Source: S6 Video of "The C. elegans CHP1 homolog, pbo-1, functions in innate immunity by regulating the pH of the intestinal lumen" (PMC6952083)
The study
The authors feed living C. elegans a pH-sensitive dye, KR35, and film its fluorescence in the intestine. They compare wild-type animals with pbo-1 and pbo-4 mutants, on harmless E. coli or on bacterial pathogens, and also measure survival and hydrogen peroxide production.

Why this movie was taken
It is one of a set comparing food bacteria and genotypes. It shows a wild-type (N2) adult fed the pathogen Pseudomonas aeruginosa (about 24 h in the methods for the video measurements), then given 10 µM KR35 for 15–30 min and filmed moving freely on an agar plate. KR35 fluoresces when acidic and is non-fluorescent when not. Intensity is shown in a rainbow colour map: black lowest, through blue, to red highest. Single panel, widefield fluorescence stereomicroscope, acquired at 10 frames per second; clips are about 30 s. No clock or scale bar is visible in the first and last frames. The authors pause the clip at one point and add an arrow, so repeated frames are editing.

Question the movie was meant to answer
Where along the intestine is KR35 fluorescence seen in a P. aeruginosa-fed wild-type animal, how bright is it, and does it change over time?

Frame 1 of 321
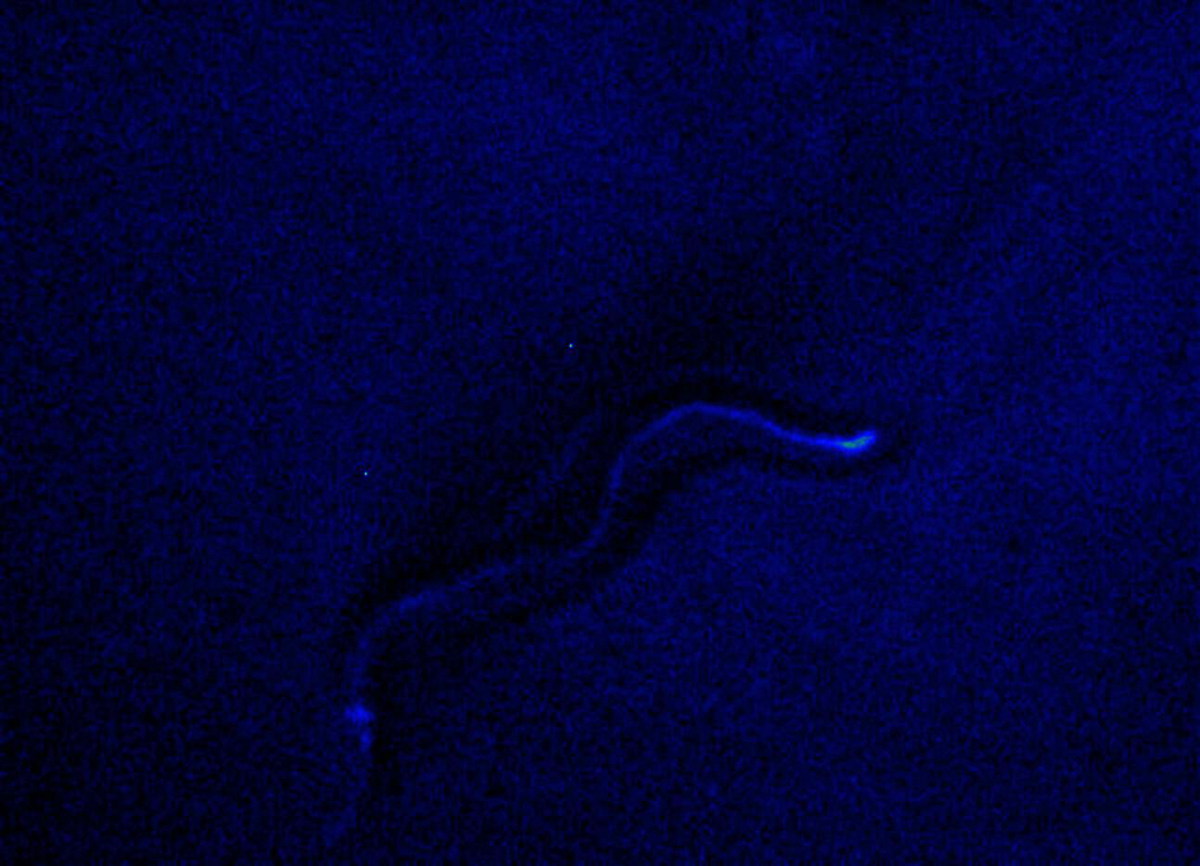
The C. elegans intestine is a tube of 20 epithelial cells running from the pharynx to the rectum. The pharynx pumps in bacteria, and the epithelium acidifies the lumen around them. In other work on healthy, well-fed animals, luminal pH falls toward the posterior, and roughly every 50 s, in step with the defecation rhythm, intense acidity shifts briefly into the foremost intestine. At the posterior body contraction of each cycle, the exchanger PBO-4, which needs its regulator PBO-1, moves protons across the basolateral membrane to signal to muscle. Swallowed KR35 reports luminal acidity by fluorescing. The movie asks whether this pattern persists in a wild-type adult fed P. aeruginosa.

At this instant the acid is concentrated at one end of the gut: KR35 is strongest in a short terminal stretch and fades to a thin thread through the mid-body, barely above background. I take the bright end to be the posterior intestine, because it lies close to the body's end, while at the other end a faint pharynx-length stretch extends beyond two weak spots, possibly near the pharynx–intestine junction. This assignment is provisional. Even the peak is modest on the intensity scale, suggesting either mild acidity or little swallowed dye; one frame cannot separate these or reveal rhythm.

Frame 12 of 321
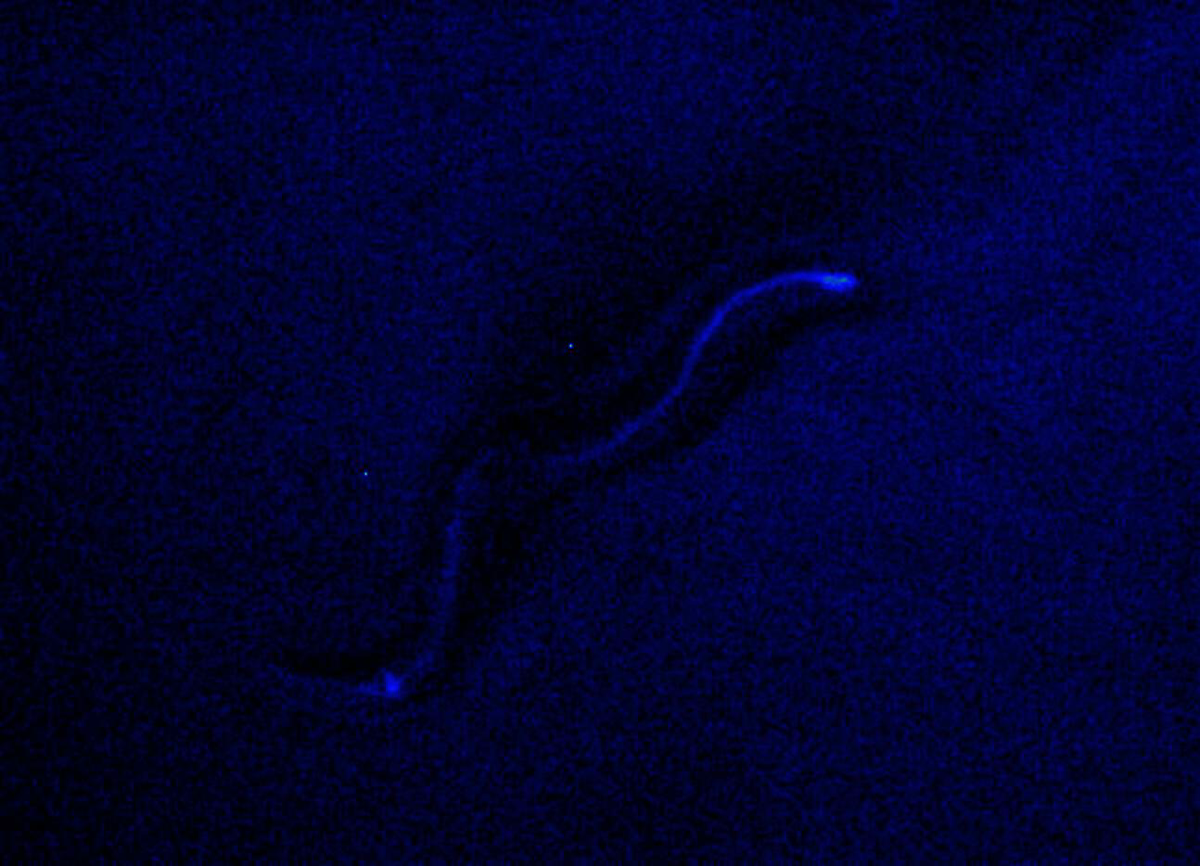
The animal is crawling forward with its faint end leading, which strengthens the provisional orientation: the KR35-bright stretch is the posterior intestine, and the two weak spots lie at the front of the gut, behind the pharynx. Apart from one abrupt shift of the whole animal, probably the plate being moved, the faint tip bends to new angles and the body follows it while bends pass back toward the bright end, as head-to-tail muscle waves would produce. A reversal would need the opposite polarity, but that seems less likely.

Over roughly a second, acidity stays concentrated in the posterior lumen, with a weak thread through the mid-gut and small anterior spots that move with the animal without brightening or spreading. The posterior peak looks slightly weaker at the end, but the change is small and could reflect motion or focus. This is far shorter than a typical 50-second defecation cycle, so the absence of an anterior acid flash says nothing yet about whether infection has disturbed the rhythm.

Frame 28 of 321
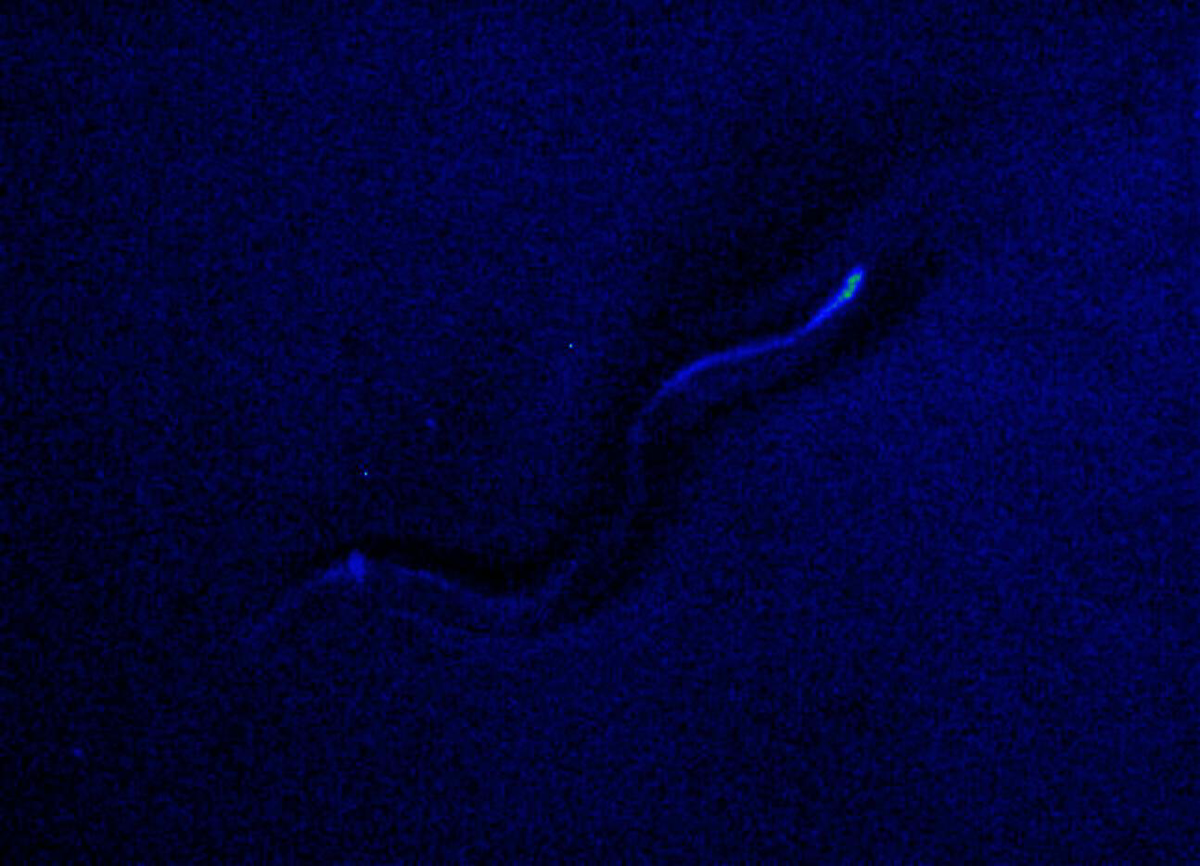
The posterior intestine keeps the strongest acid signal, and its KR35 peak rises over about a second and a half. The terminal stretch is steady or slightly dim at first, then brightens and stays brighter through the end, so the earlier slight dimming was not the start of a decline. The lumen may be becoming more acidic here, but the rise coincides with the tail straightening and then bending the other way. Gut contents squeezed together, or a tail brought into better focus, would also concentrate the signal.

The acidity does not travel forward: the mid-gut thread stays weak, and the signal behind the pharynx, now reading as one compact spot, does not flare. The tail shows no obvious shortening to suggest a posterior body contraction. The animal crawls on head first, with bends passing tailward; the late jump of the whole body is probably another plate adjustment. Its coordinated locomotion persists despite the *P. aeruginosa* diet.

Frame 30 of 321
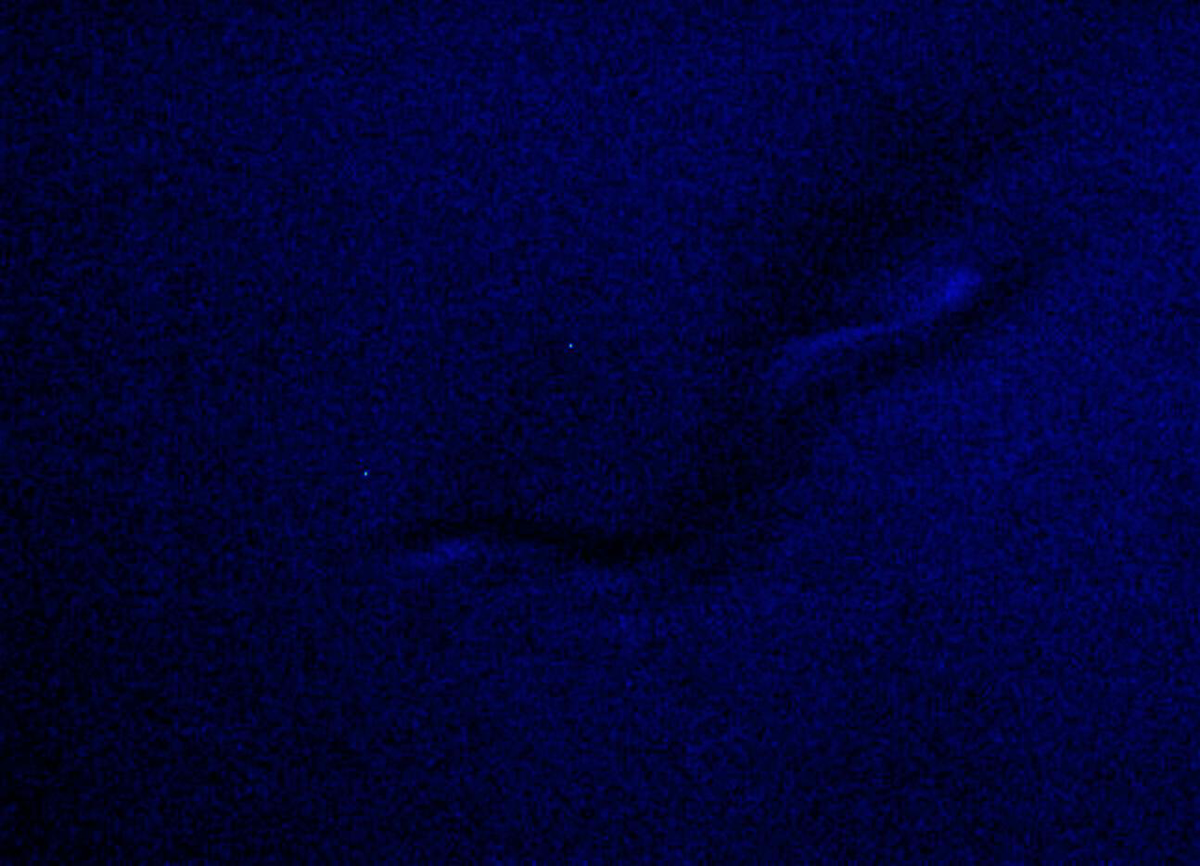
The intestine probably keeps its acidity unchanged here: the sudden weakening of KR35 along the whole gut is best read as motion blur, not alkalinization. The posterior lumen holds its raised signal at first, then within a tenth of a second the posterior stretch, the mid-gut thread and the spot behind the pharynx all smear and fade together. At the same moment the whole animal shifts tailward while keeping nearly the same bends, too far and too uniformly for backward crawling, so the plate was probably moved again.

A real pH change would require protons to be neutralized or removed along the entire gut at once, which is unlikely this fast. Expulsion of dye through the anus would empty the posterior gut first, and would not blur the anterior spot as well. The posterior-high pattern survives even in the smear, and nothing indicates a defecation contraction or an anterior acid shift. The intensity at this instant should not be used to judge acidity.

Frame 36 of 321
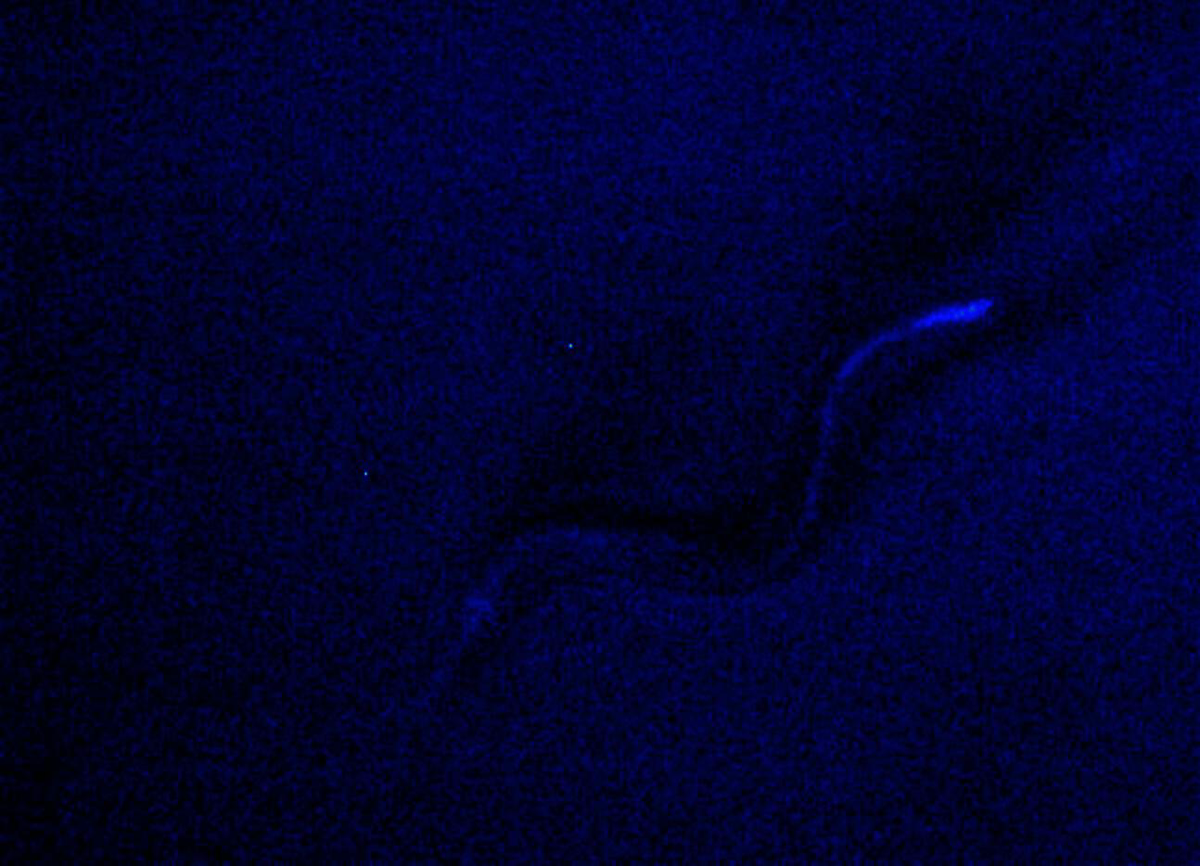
The intestine still holds its acid at the posterior end, and KR35 there recovers within a tenth of a second of the animal coming to rest, together with the mid-gut thread and the spot behind the pharynx. This supports motion blur as the cause of the preceding loss: protons removed along the whole gut would hardly return everywhere at once.

The posterior peak is highest just after this recovery and then eases slightly over half a second while the tail straightens, so changing tail angle, focus or redistributed contents could explain it as well as a small pH rise. The sharper final dimming coincides with another shift of the whole animal and also affects the anterior spot, so it is not good evidence of alkalinization.

Before that shift, the animal advances head first, with faint signal along the pharynx ahead of the compact spot, perhaps dye in its lumen or background tissue fluorescence. Neither region flares, and no clear posterior contraction occurs.

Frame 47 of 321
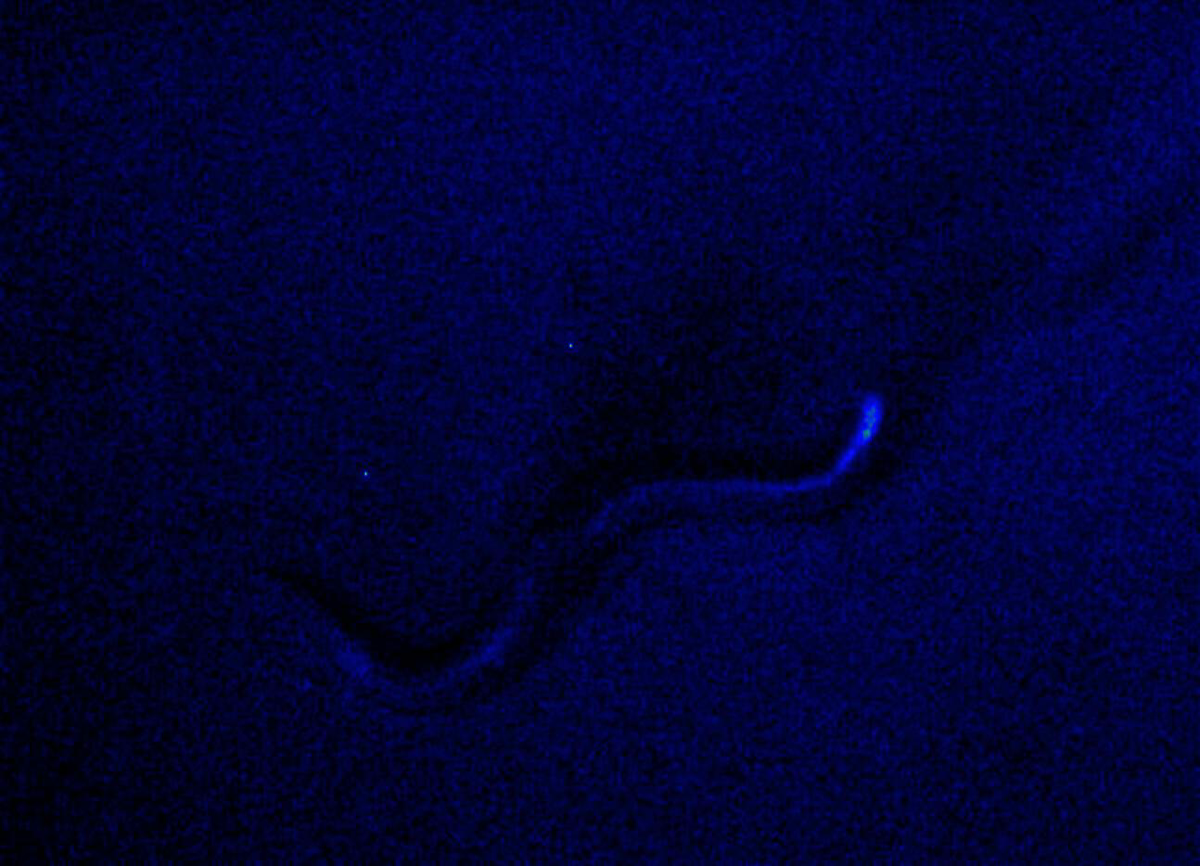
The posterior intestinal lumen remains the most acidic region seen by KR35, and its signal climbs for most of a second. Part of the recovery from the previous frame is simply the end of motion blur, but the peak keeps rising while the animal crawls smoothly. It then drops for a single moment as the head and the gut smear together, and returns a tenth of a second later, so that drop is displacement and not alkalinization. Real proton secretion could contribute to the rise. However, the bright stretch also looks more compact as it brightens and the tail swings into a new bend, so squeezed contents or better focus explain it at least as well. The tail does not clearly shorten and relax as in a posterior body contraction.

The acid thread running forward from this region is easier to follow, but it does not advance as a front. The spot behind the pharynx stays weak and blurs as the head swings, so there is still no anterior acid shift. The tail follows the path already taken by the body, which strongly supports forward crawling and the posterior identity of the bright end.

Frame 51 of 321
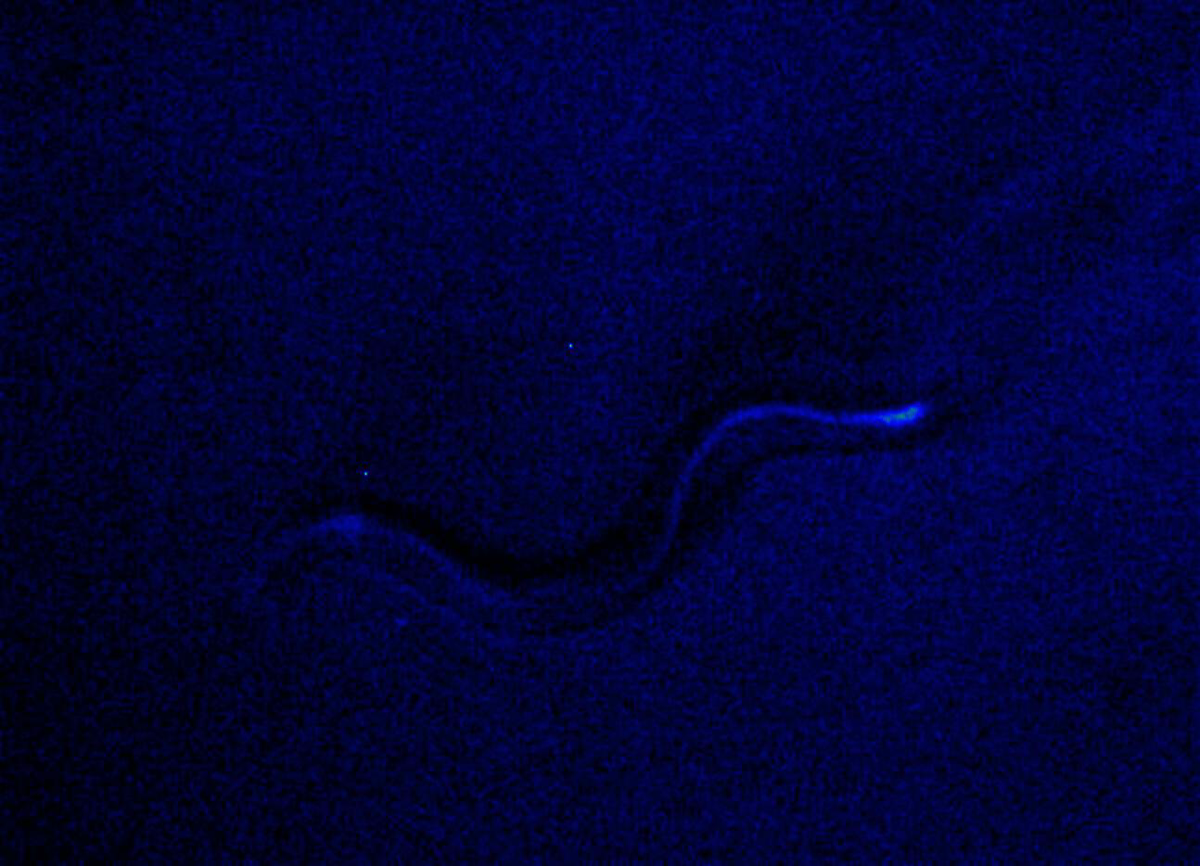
The gut keeps its acid pattern, with KR35 strongest in the posterior lumen and a thread running forward from it. The posterior peak brightens further within a tenth of a second, abruptly weakens, then recovers almost to that level as the animal settles. The dip is not alkalinization: at that instant the gut appears doubled and its signal is divided between two positions, as expected if the animal was displaced during the exposure.

Across the shift, a bend that lay near the front of the gut moves toward mid-body and the head makes a new opposite bend, again indicating forward crawling. This is a large advance for a few tenths of a second, so some time may be missing here.

The spot behind the pharynx becomes clearer, with a faint line ahead of it, but stays far weaker than the posterior gut. Better focus probably explains this; it is not an anterior acid shift. No posterior body contraction is evident.

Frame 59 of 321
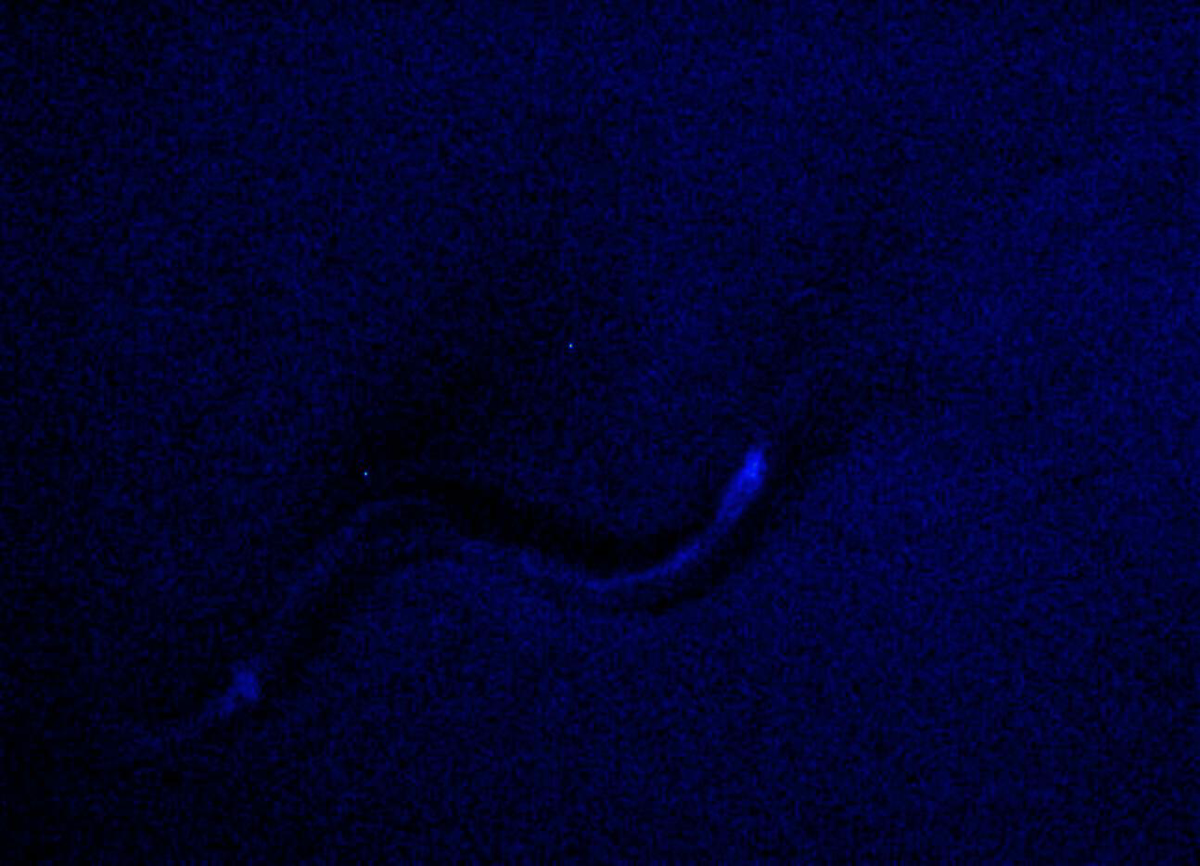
The wild-type gut keeps its posterior-acid pattern as the animal crawls steadily forward: the body wave passes tailward and the tail sweeps from nearly straight into the bend just ahead of it. KR35 at the posterior peak weakens midway, then within 0.2 s recovers to at least its starting level before the last moment. The thread ahead of it becomes easier to follow, but without a moving front. A dip so brief and fully reversed fits changing focus or contents pressed along a bending lumen more simply than rapid proton fluxes.

At the end, the posterior signal abruptly becomes shorter, broader and dimmer. The front of the gut is displaced in a similar direction, largely across the tail's axis, so sideways motion during the exposure is the likeliest cause. A beginning posterior body contraction could also thicken the tail, but one blurred moment cannot establish it.

The spot behind the pharynx travels with the body and looks somewhat clearer at the end, yet remains weaker than the posterior lumen; this is not an anterior acid flash.

